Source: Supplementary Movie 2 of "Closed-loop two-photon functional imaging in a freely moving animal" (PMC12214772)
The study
The authors build a two-photon microscope that tracks one neuron in real time while a second scan head images the volume around it, and use it on unrestrained Drosophila larvae.

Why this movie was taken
A second-instar larva expresses GCaMP6f (green, calcium-sensitive) and hexameric mCherry (red, calcium-insensitive reference) under R36G02-Gal4, which labels segmentally repeated ventral nerve cord (VNC) interneurons, including A27h and M. Data are shown as recorded by the tracker, without offline registration or intensity correction, over the full scan region; the VNC can lie at any orientation. Left: infrared image of the larva, offset to add back stage motion, with pink dots for approximate tracked location and a printed behaviour label; a white square on the body is a laser artifact. Right: GCaMP6f (top) and mCherry (bottom), each as an XY projection with two side projections; colour bars give photon rate (MHz). Scale bars 1 mm (left), 50 µm (right). Printed clock 3995.4 to 4255.1 s.

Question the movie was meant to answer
How do the green and red signals look before offline correction as the larva behaves, and does either vary with behaviour?

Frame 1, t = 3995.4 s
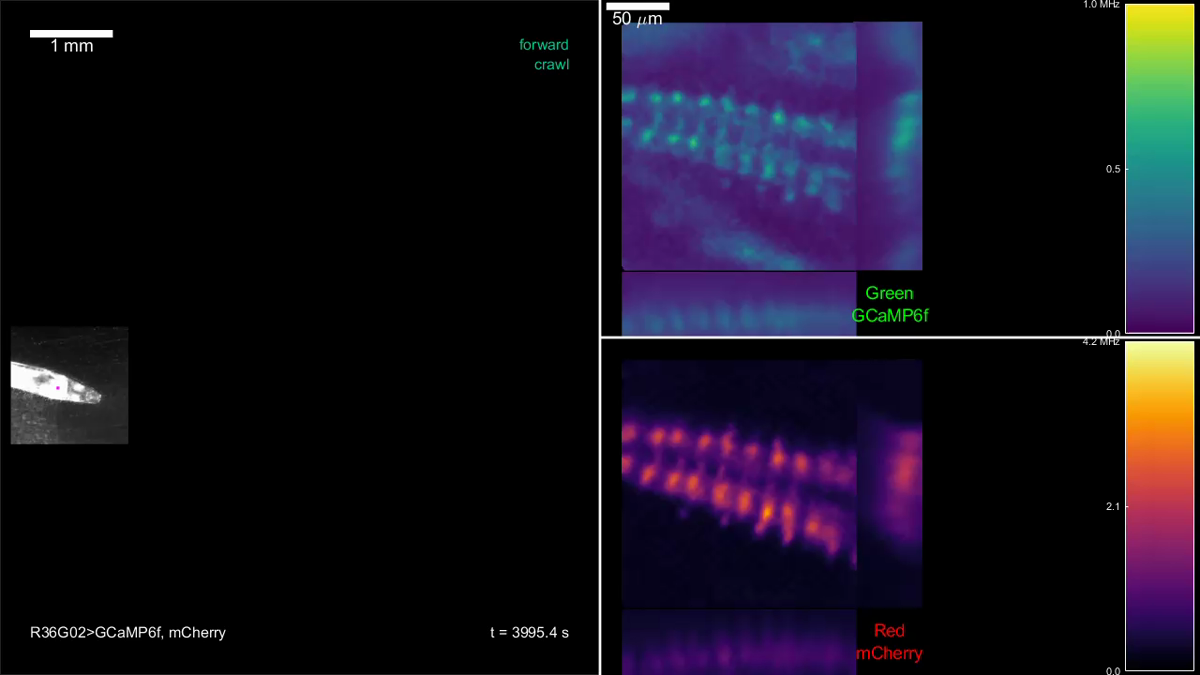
A Drosophila larva crawls by passing a wave of muscle contraction along its body segments, and the ventral nerve cord (VNC) repeats the controlling circuitry in each segment. R36G02 labels some of these repeated interneurons. From other work, A27h excites motor neurons during forward crawling and also recruits inhibition that holds back the segment ahead, helping the wave travel tail to head. GCaMP6f brightens when calcium rises in active neurons, whereas mCherry should report only how much labelled tissue is being sampled and how well, so a change shared by both markers points to motion or optics rather than activity. The experiment asks how far each raw signal follows behaviour.

The larva is scored as crawling forward, its tapered head end extended. Its VNC appears as two rows of regularly spaced labelled clusters flanking the midline, joined by thin bridges that are probably commissural neurites. GCaMP6f is moderate in many segments, with no one segment clearly dominating, so this frame alone cannot locate an activity wave. mCherry itself differs between the two sides, probably from cord tilt, depth or expression. Diffuse GCaMP6f-channel light outside the cord lacks an mCherry counterpart and is probably autofluorescence from other body tissue.

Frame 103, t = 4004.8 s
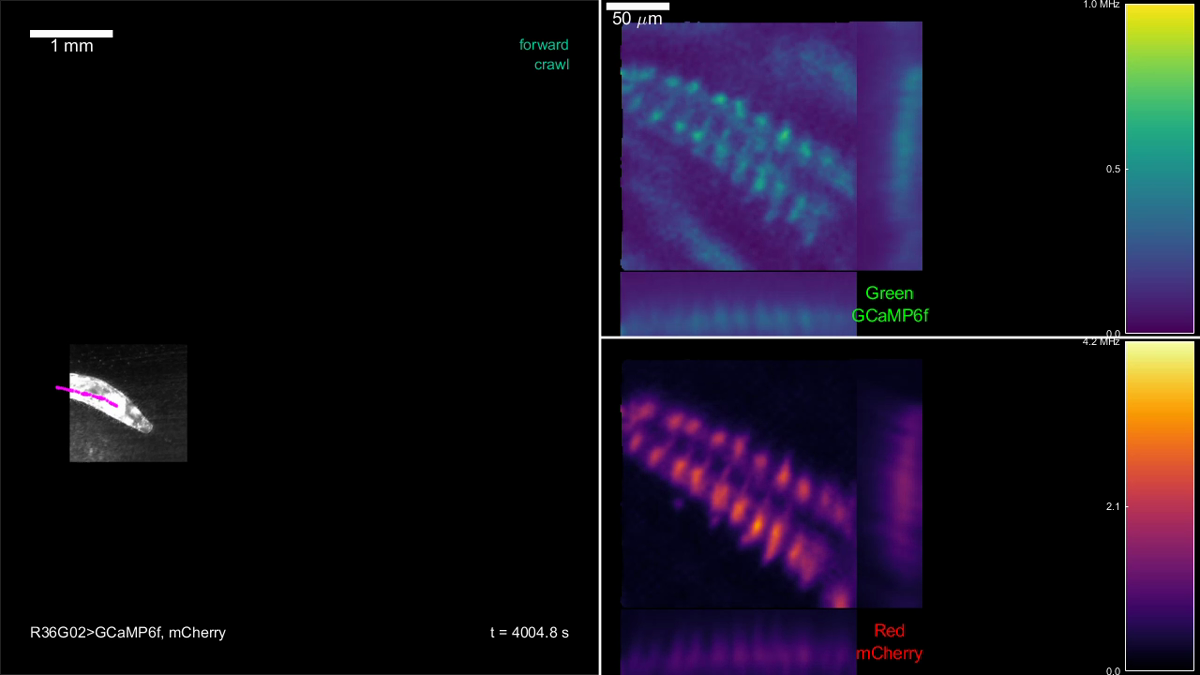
The larva keeps crawling forward while bending its path toward one side. Its tracked cord site advances about 0.75 mm in 9.4 s, unevenly, with little progress around 3998.7–4000.1 s, as expected if each peristaltic wave moves the body in steps. The front of the body curves first, and the VNC turns with it by nearly 20 degrees. Steering probably comes from stronger contraction on the inner side of the curve, though no muscle is labelled here.

Calcium waves accompany these steps. GCaMP6f rises first in tail-side clusters and bridges, at about 3997.3, 3999.6, 4002.0 and 4004.3 s, and up to about 1 s later toward the head. mCherry flickers within strides but shows no comparable sweep, so the travelling part is activity. Tail-to-head order is what A27h shows in forward waves (PMC4829418) and in freely crawling larvae (PMC10303936), although other labelled cells may contribute.

The paired segmental clusters keep their order and spacing, and the same row stays brighter in mCherry, so this side difference persists through the turn. Tissue beside the cord shifts and changes brightness in the GCaMP6f channel only, so GCaMP6f-channel changes without mCherry changes are not always neuronal.

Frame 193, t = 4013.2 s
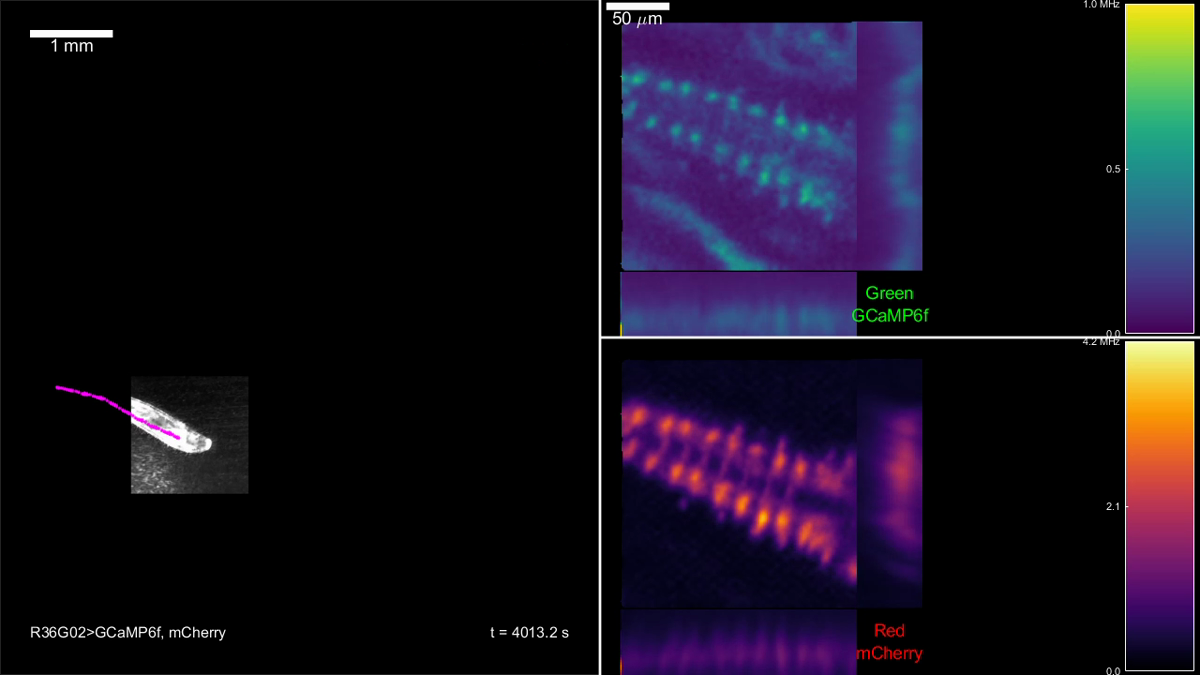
The larva crawls on for most of this interval, then its forward-crawl label ends at about 4012.7 s. Its tracked cord site travels about 0.8 mm, again in steps, with one slow spell near 4009.0–4010.4 s. Between 4011.8 and 4013.2 s the head shortens from a tapered cone to a blunt tip and angles back against the earlier bend. This is probably a head retraction as the larva pauses or begins to reorient.

Four more calcium waves run from tail to head, starting near 4005.7, 4008.0, 4009.5 and 4011.3 s. The last reaches the anterior cord at about 4012.7 s, just as crawling stops being scored, and no new wave starts behind it.

The VNC rotates back roughly 8–10 degrees with the front of the body. The dimmer mCherry row and the bridges between rows brighten and sharpen, so the side difference noted earlier depends at least partly on cord tilt or depth, not only on expression. Meanwhile GCaMP6f falls at its brightest cluster and in the region between the rows. Because mCherry rises as the waves end, this fall probably reflects lower calcium as crawling stops.

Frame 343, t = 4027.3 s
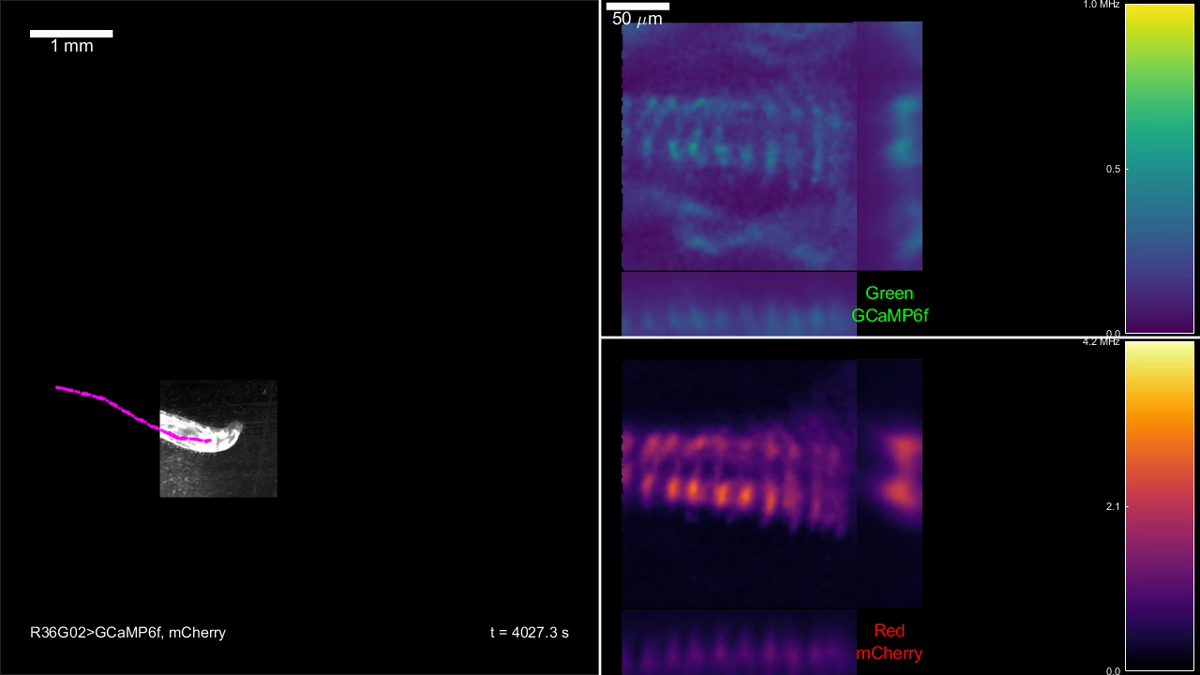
The larva pauses, takes a brief forward advance, then sweeps its head sharply to the side opposite its first turn, probably to sample a new direction or start a reorientation. From 4013.2 to 4020.2 s body and cord barely move. Forward crawl is scored from about 4022.1 to 4026.8 s as the head extends, already angled toward the new side, and the tracked site gains about 0.35 mm. By 4027.3 s the label is gone and the head is hooked.

During the pause no calcium wave crosses the cord. Average GCaMP6f falls about a third below its crawling level while mCherry stays slightly higher, then it recovers within about 2 s of the restart. That quick return rules out bleaching as the main cause, so calcium in these cells is lower when the larva is not crawling. Three weaker GCaMP6f pulses accompany the brief advance, and GCaMP6f dips again as the head sweeps.

With the head sweep the VNC rotates about 20 degrees. Clusters near its head-facing end dim and smear into stripes in both markers, probably because the cord tilts or deforms, and this local loss should not be read as silenced neurons.

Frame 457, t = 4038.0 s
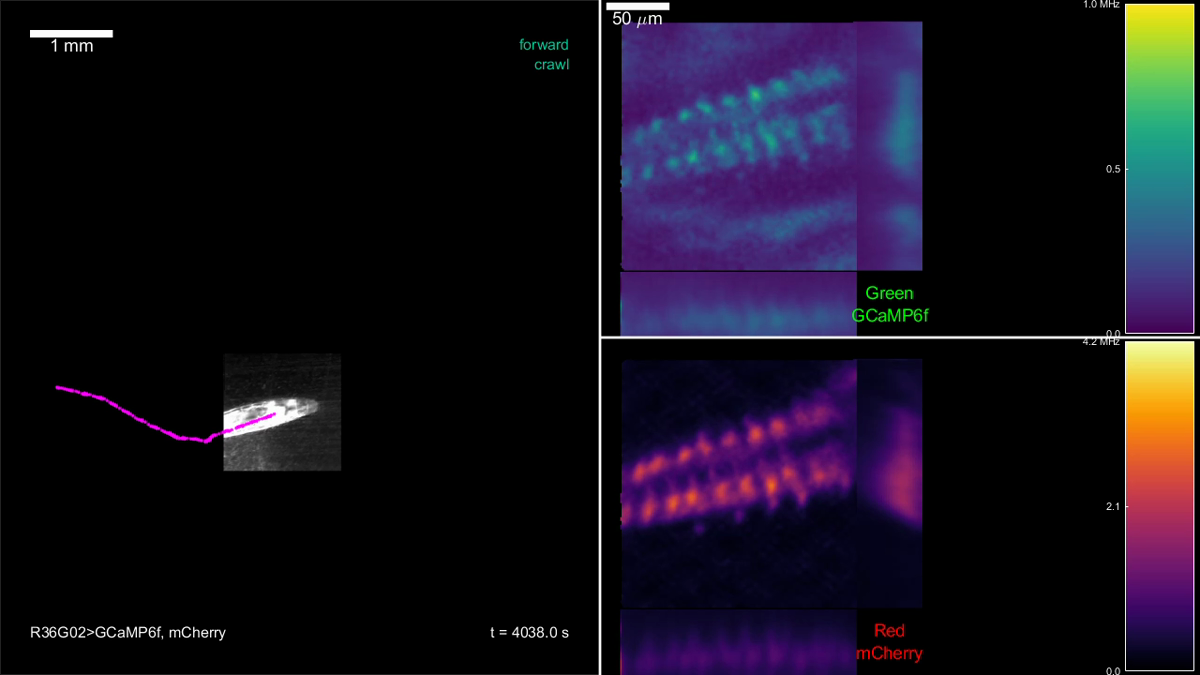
The larva commits to the direction its head sampled, turning the sweep into a new forward run. By 4029.1 s the hooked head has extended along the new heading, forward crawl is scored, and the rest of the body then straightens behind it. From other work, larvae complete such turns by sending peristaltic waves that gradually bring rear segments into line with the head (PMC3156121). The tracked cord site bends sharply onto a straight path and advances about 0.85 mm by 4038.0 s, in steps about 2 s apart.

The VNC rotates roughly 20 degrees with the turn, mostly by 4029.1 s, and its head-facing clusters resolve again in both markers. This quick reversal supports the earlier reading of tilt or deformation rather than silenced neurons.

Calcium waves resume with crawling. GCaMP6f rises at the tail-side clusters at about 4029.6, 4031.5, 4033.3, 4035.2 and 4037.1 s and reaches anterior clusters within about 1 s each time. Average GCaMP6f returns to its earlier crawling level while mCherry stays similar, so the waves and the higher calcium both belong to active locomotion.

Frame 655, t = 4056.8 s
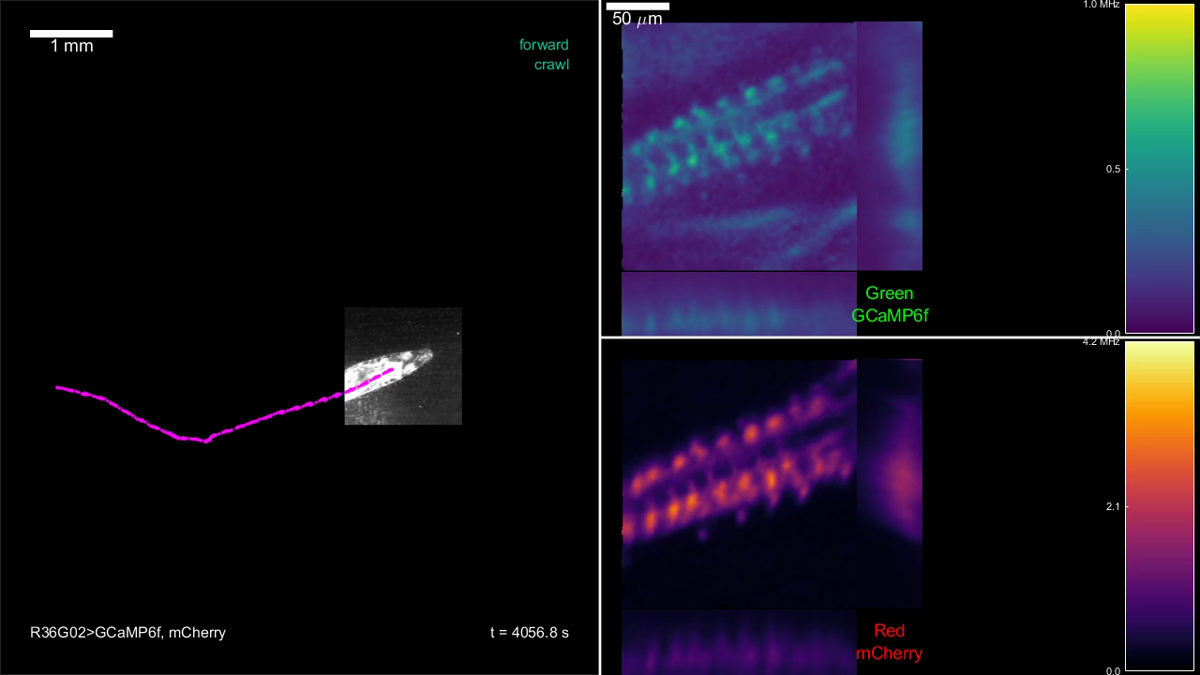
The larva sustains its forward run, and its tracked VNC site advances about 1.55 mm in 18.8 s. The trail alternates dense and sparse stretches, as expected from repeated peristaltic strides. Its path curves gently and the cord rotates only about 5 degrees, with no head sweep, so the earlier reorientation has settled into steady locomotion.

Nine calcium waves pass along the cord, starting at the tail between 4039.0 and 4055.8 s, about 1.9–2.4 s apart, and each reaches the anterior clusters roughly 1 s later. The strides match them in number, so wave and step share one rhythm. Average GCaMP6f fluctuates rather than climbing, so continued crawling adds no sustained increase beyond that at run onset. Both markers also dim and recover partly together within strides, which is mostly motion or depth, but mCherry does not show the travelling order.

At the head-facing end, a thin longitudinal strand becomes clear in GCaMP6f and is also visible in mCherry, probably neurites running along the cord. Tissue beside the cord narrows into streaks without an mCherry counterpart, consistent with non-neuronal tissue deforming.

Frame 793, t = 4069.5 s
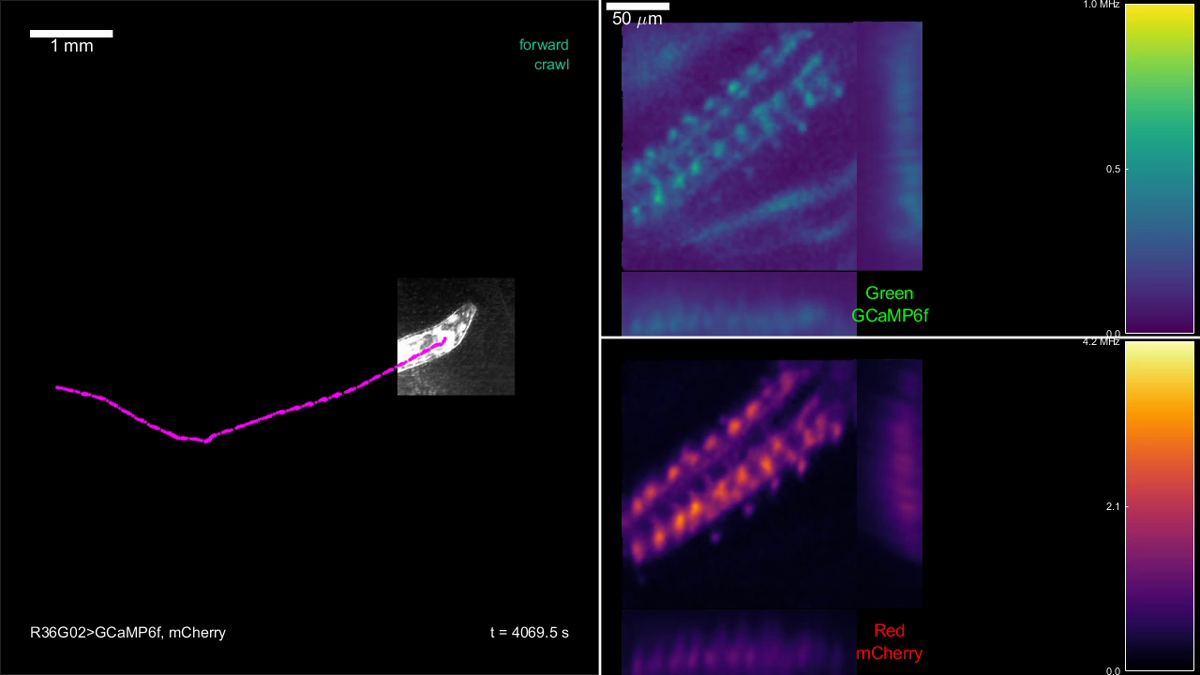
The larva slows, then sweeps its head into another turn. Its tracked VNC site advances about 0.7 mm, with less progress per sample after 4063.4 s. Body and cord stay nearly straight until 4067.6 s. Forward crawl then stops being scored for about 1 s (4068.0–4068.9 s) while the head blunts and hooks toward the side of its earlier sweep. By 4069.5 s it is extending along that side and forward crawl is scored again, although whether the larva will commit to this heading is not yet visible.

Calcium waves continue from tail to head but become less frequent, starting near 4058.6, 4061.0, 4063.3, 4066.1 and 4069.4 s, so the interval between them grows from about 2.4 to 3.3 s. The head sweep falls in the gap before the last, whose start explains why tail-side clusters are brightest at 4069.5 s.

The VNC swings about 15 degrees with the head. Its head-facing clusters smear in mCherry at 4068.5 s, as in the earlier sweep, and are distinct again by 4069.5 s, so the deformation reverses within about 1 s. One cluster in the dimmer mCherry row stays GCaMP6f-bright between waves, suggesting a persistent local difference as well.

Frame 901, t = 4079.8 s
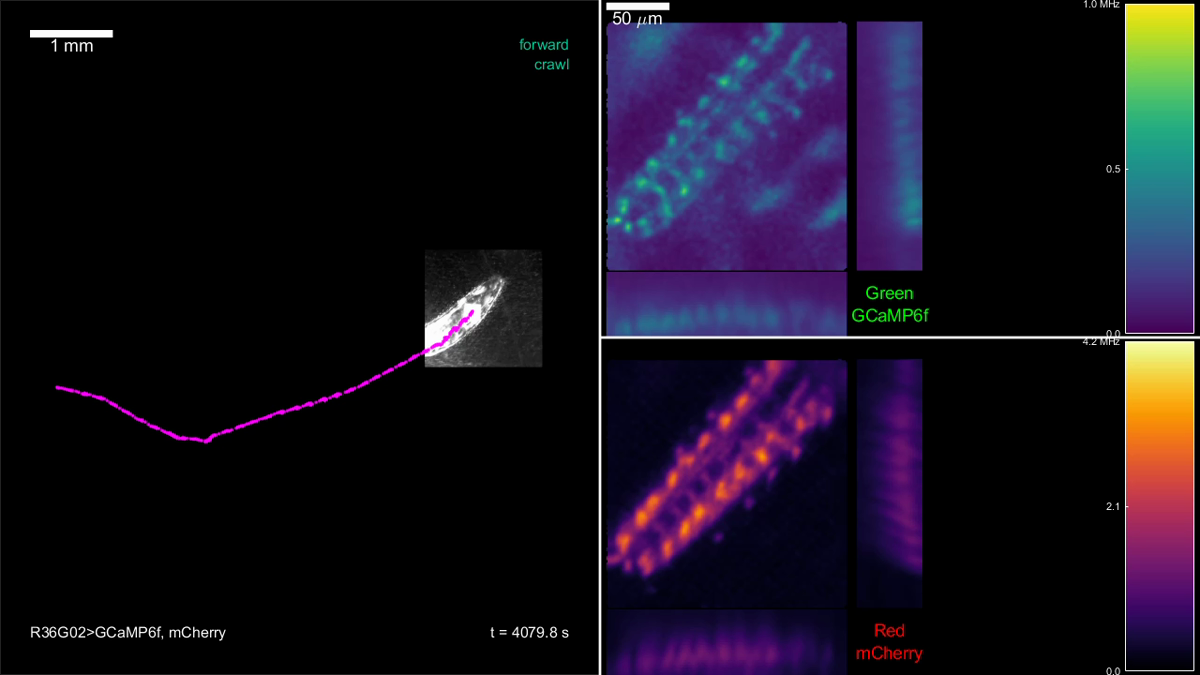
The larva commits to the turn: its sharply bent head extends along the new heading, the body behind straightens, and the VNC rotates about another 10 degrees. The tracked site advances roughly 0.5 mm in three bursts (4071.3–4073.2, 4074.6–4076.5 and 4077.9–4079.8 s), with near-stalls between, as expected from peristaltic strides about 3.3 s apart.

Each burst is tied to one calcium wave. GCaMP6f lights tail-side clusters and bridges, then moves headward over about 1.5 s, reaching the anterior cord near 4070.8, 4074.6 and 4077.8 s. The fastest advance follows that arrival by about 0.5–1 s, and the next wave begins at the tail after it (near 4072.7 and 4076.4 s). This explains why brighter clusters lie mid-cord to anterior at the stalls and tailward after each advance. mCherry follows the same rhythm without travelling, dimming before each burst and brightening after it, so that part is motion, depth or cord shape changing with the stride.

The cord's rounded tail tip also enters view, with bright GCaMP6f clusters where the rows converge.

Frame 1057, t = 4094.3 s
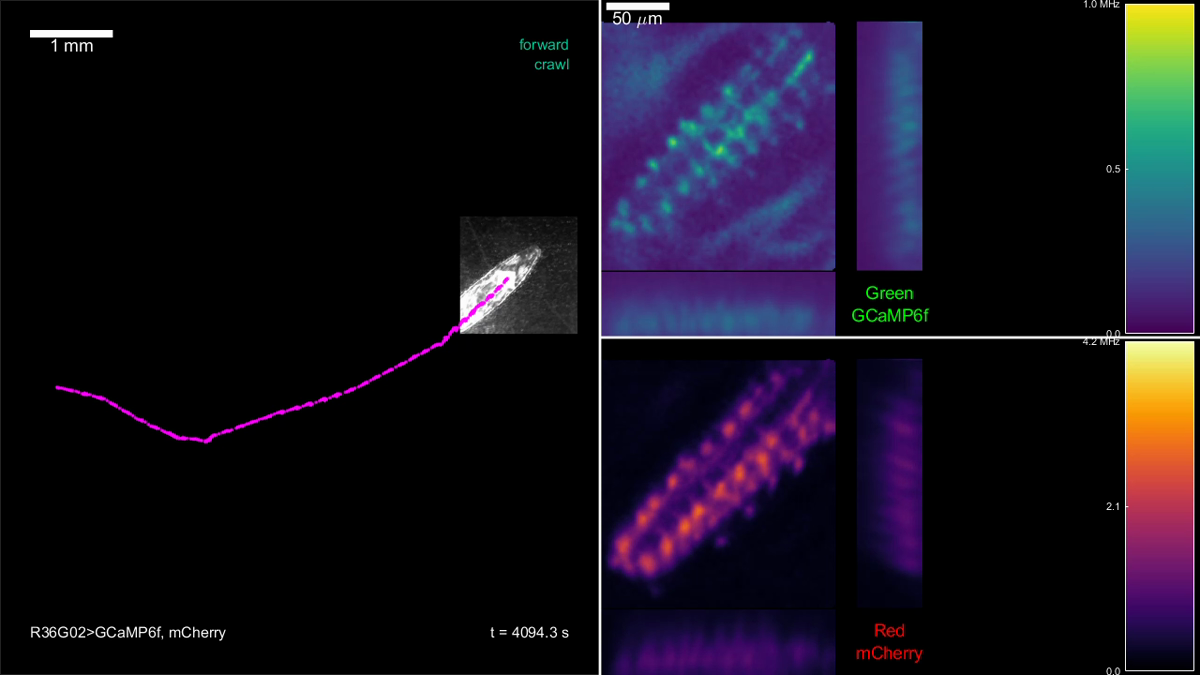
The larva settles onto its new heading after a brief hesitation. Its head blunts and bends slightly toward the opposite side at 4082.1 s while the tracked site barely moves, then re-extends by 4084.5 s, probably an aborted head sweep within a bout still scored as forward crawl. The site then advances to a total of about 0.6 mm, slowing again near 4089.6–4092.0 s, with little further VNC rotation. Both markers dim at the hesitation, and mCherry smears at the cord's head-facing end, so much of that fall is motion or deformation.

The calcium rhythm is barely interrupted: waves leave the tail near 4080.2, 4083.5, 4086.7, 4090.0 and 4092.8 s and take about 2 s to cross the visible cord. As each passes, the bridges between the rows light in sequence along with the clusters, so the activity fills midline-crossing neurites, and an anterior longitudinal strand brightens in the same rhythm. At 4094.3 s one of these waves is crossing mid-cord to anterior, which is why tail clusters fade there in GCaMP6f but remain clear in mCherry.

